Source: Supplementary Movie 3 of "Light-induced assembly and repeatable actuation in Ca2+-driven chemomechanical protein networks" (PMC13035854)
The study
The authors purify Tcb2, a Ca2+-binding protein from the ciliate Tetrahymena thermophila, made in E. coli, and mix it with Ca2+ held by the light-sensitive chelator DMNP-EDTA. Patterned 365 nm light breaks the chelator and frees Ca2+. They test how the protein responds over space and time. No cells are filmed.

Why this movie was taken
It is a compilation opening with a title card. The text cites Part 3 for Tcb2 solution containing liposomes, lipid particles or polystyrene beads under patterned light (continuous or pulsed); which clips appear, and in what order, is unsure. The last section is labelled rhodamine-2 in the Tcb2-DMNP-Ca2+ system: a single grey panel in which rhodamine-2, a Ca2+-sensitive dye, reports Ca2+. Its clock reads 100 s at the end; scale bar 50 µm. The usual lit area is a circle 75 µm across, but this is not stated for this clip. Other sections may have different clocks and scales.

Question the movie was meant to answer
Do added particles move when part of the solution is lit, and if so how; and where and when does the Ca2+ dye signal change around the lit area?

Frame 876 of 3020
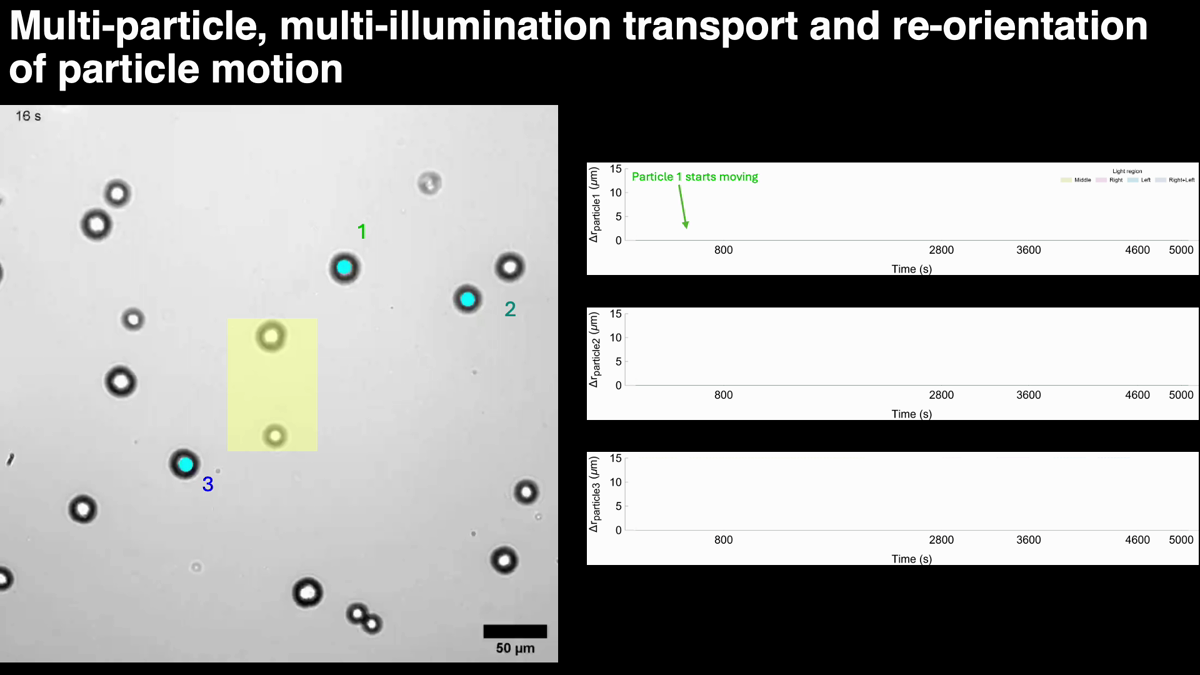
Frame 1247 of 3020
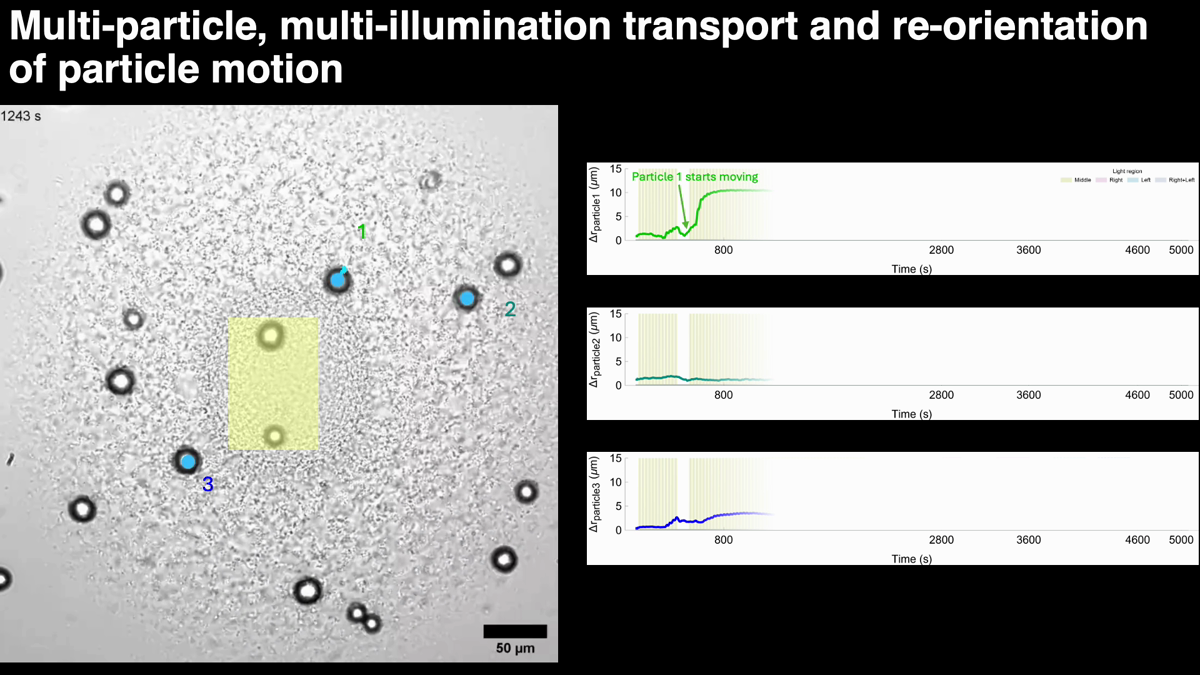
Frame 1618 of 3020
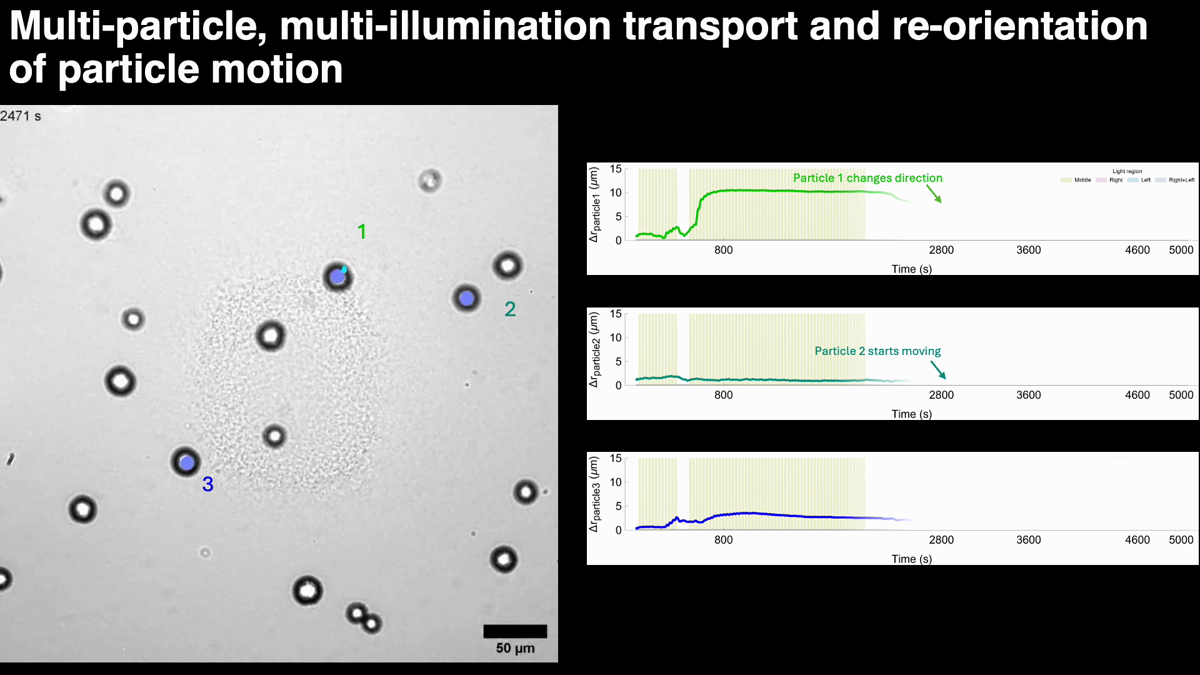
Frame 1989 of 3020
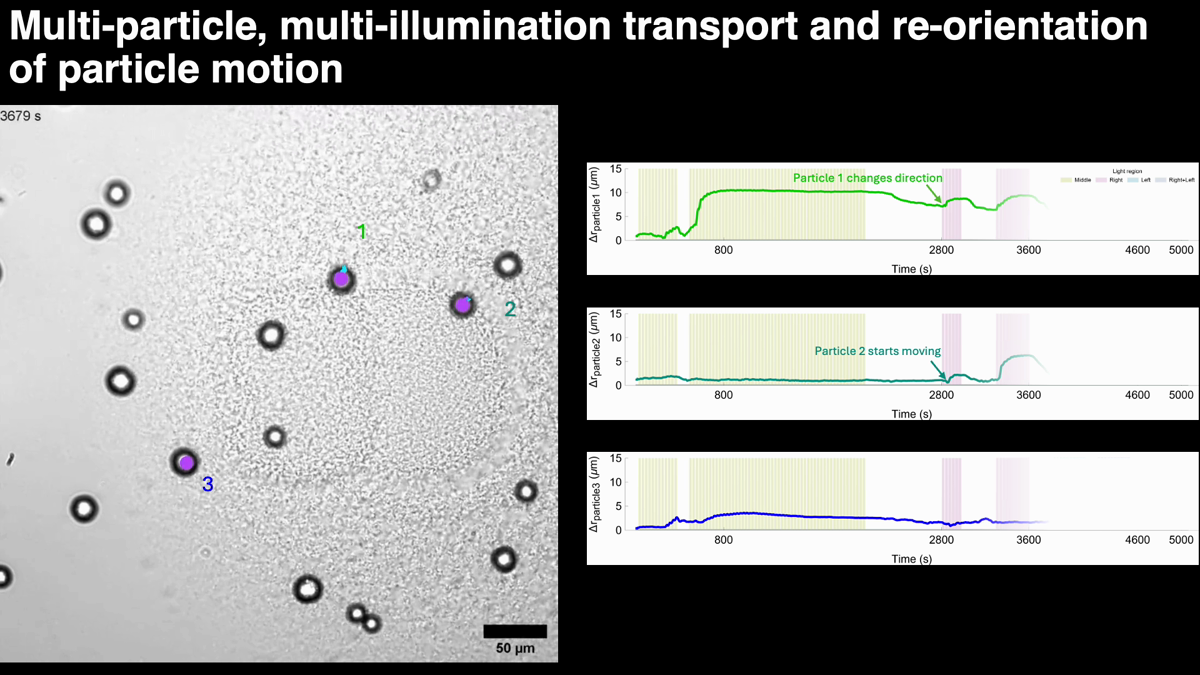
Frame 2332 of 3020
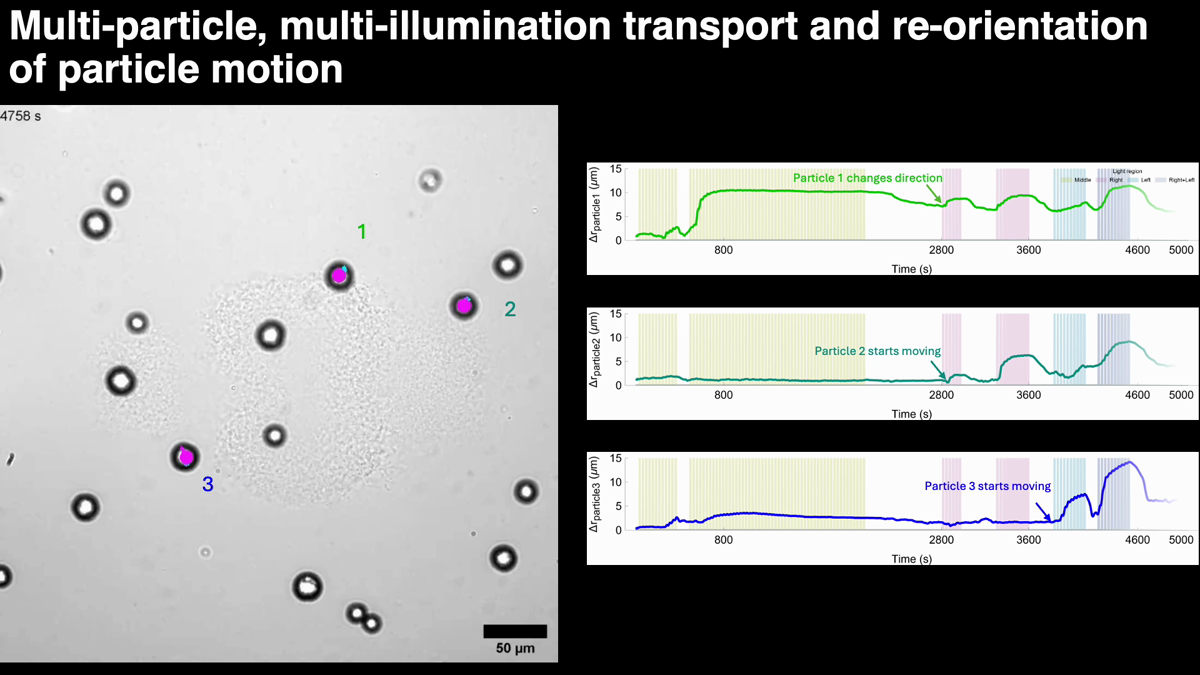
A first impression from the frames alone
The solution keeps a spatial memory of past illumination. Seen: early pulses give mesh that vanishes between pulses, while later mesh outlasts the intervals. After pulses end, the field clears from outside in, leaving a patch around the middle site, larger than the lit rectangle. A faint middle patch is still present at about 3,263-3,283 s after newer right-side mesh has dissolved, and remnants at 4,758 s again favour formerly lit sites. Known: photolysed DMNP-EDTA loses its Ca2+ affinity. Inference: spent chelator writes a slowly diffusing record of light dose. But small photoproducts should spread over such distances within many minutes, so the long persistence could also mean aged or cross-linked Tcb2, or photodamage.

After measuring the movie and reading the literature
Protein mesh leaves a lasting patch where lit
In one movie, after long pulsed lighting, a calcium-triggered protein mesh did not fully dissolve: a sharp-edged patch around the old light spot was still there over a thousand seconds later, keeping some of its fine pattern while new mesh grew over it and dissolved again.

What is missing comes first. The claim that old light changes later assembly needs equal pulses at pre-exposed and naive spots, fresh chelator, and more than one specimen. None is available, and the other movies have no second site or long dark interval. What follows is one movie.

Tcb2 mesh assembles when light frees Ca2+ and should dissolve when chelator takes it back. After the first short middle series, texture falls to near the bare-field level within about 100 s. After the second, nearly half-hour series, the outer field clears in minutes, from outside in, but a patch of about 146 x 189 µm stays around the 67 x 100 µm lit rectangle. Right-side light buries it in fresh mesh; that mesh dissolves to floor and the patch reappears with the same area fraction, 0.154 against 0.153, about 1,100 s after middle light ended. At 4,748 s it is still visible. The reader's observation is confirmed, but a lasting patch is shown at 1 of 3 sites: the right site cleared almost fully after its second series, and its last remnant and the left one were only about 280 s old.

The reader's explanation, spent chelator as a slowly spreading record, is not the best one. Mesh re-formed from altered solution should have a new random pattern. Instead, across four later growth-dissolution cycles, the right, upper and lower halo match in 10 of 12 comparisons, and bare frames in 0 of 6. The left halo and the rectangle give no clear match (0 of 8), and over the longest lags the match is lost or unconvincing. The pattern also moved 3-4 µm as a piece. With the paper's diffusion constants, chelator would spread about 470 µm in 1,100 s, yet the edge is 20-24 µm wide. Partly undissolved, slowly changing network fits best. Why it resists dissolution is untested: slow unbinding, ageing, cross-linking and adhesion all remain.

I first thought new mesh grows preferentially toward the patch. Both right series show this at 50-60 px, but not near the light, and naive mesh is itself uneven. I withdraw it as a finding.

The source paper describes ratchet-like persistence at one site and 'near-complete' disassembly in this clip. Its 5000 s panel shows the patch, unremarked; its kymographs show streaks lasting across 30 s cycles; Fig. S28 plots beads only. Dose-dependent Tcb2 persistence and memory in another photo-gel are known. This is a new case of a known kind.

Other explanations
Spent chelator as local record (the reader's inference): for, the paper's model needs chelator loss for growth; against, diffusion estimate, sharp edge, recurring pattern. Alone about 7%. Chamber-wide chelator loss may add, and could partly explain why the first series cleared and the second did not; far mesh still clears after later series.
Photo-cross-linking or photodamage: for, site and dose; against, patch reaches well beyond the rectangle and texture is weaker inside it (4.1 against 5.9), though scattered light or network drawn through the beam could blur this. About 30% as the reason for resistance; a form of material memory.
Adhesion to glass: against, the 3-4 µm shift. About 15%; also material memory.
Material that turns over while templating itself: fits the loss of match at long lag; about 15%.
Lasting local free Ca2+: under 5%, small-ion diffusion.
Debris, focus or compression artefact: field bare at 0 and 491 s, texture 6-9 times floor, patch visible in the published figure; under 2%.
These overlap and do not sum to 100%.

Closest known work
PMC13035854 (source, opened) is nearest: persistent 'ratcheted' network and slow dissolution at one lit site. Left as new: a patch that outlasts surrounding and newer mesh for about 1,100 s, with partial pattern recurrence across growth-dissolution cycles driven from other sites.
PMC12661445 (JBC 2025, passages opened): with DMNP-EDTA, short pulses give transient and longer pulses sustained Tcb2 networks. Same dose dependence of persistence; passages read use single pulses and report no memory of place.
PMC13676842 (Small 2026, passages opened): photoreversible small-molecule hydrogel keeps clusters ('molecular memory') and reassembles with scars. Same general idea, different chemistry.
Five other searches gave nothing nearer.

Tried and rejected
Biased regrowth (my earlier claim, withdrawn as a finding). For: at the start of both right series, 2 of 2, mesh at 50-60 px is stronger on the patch side (11.5 against 2.5; 12.0 against 4.2). Against: the patch side already had 5.8-6.2; near the rectangle the sides are about equal (14.5 against 15.0 at 10-20 px; later 15.8 against 17.4); naive middle mesh is itself uneven to the right (3.5 against 7.1 at 60-70 px, 1.3 against 5.5 at 70-80 px). The left-series bias runs in that same direction and on a baseline of about 5-8, so it is confounded.
'Remnants at all three sites' (my earlier wording) withdrawn: lasting at 1 of 3.
'At least 40 minutes' withdrawn: the site was overgrown in between and the pattern link at that lag is not convincing.
First texture measurement masked most of the field; redone in a check. Pulse counting rejected: every sixth frame decoded, so pulses alias. Lit frames not used inside rectangles (overlay lowers contrast). First-pulse strength at naive and later sites not compared: time since pulse unknown. Movie 2 decay ends too early.

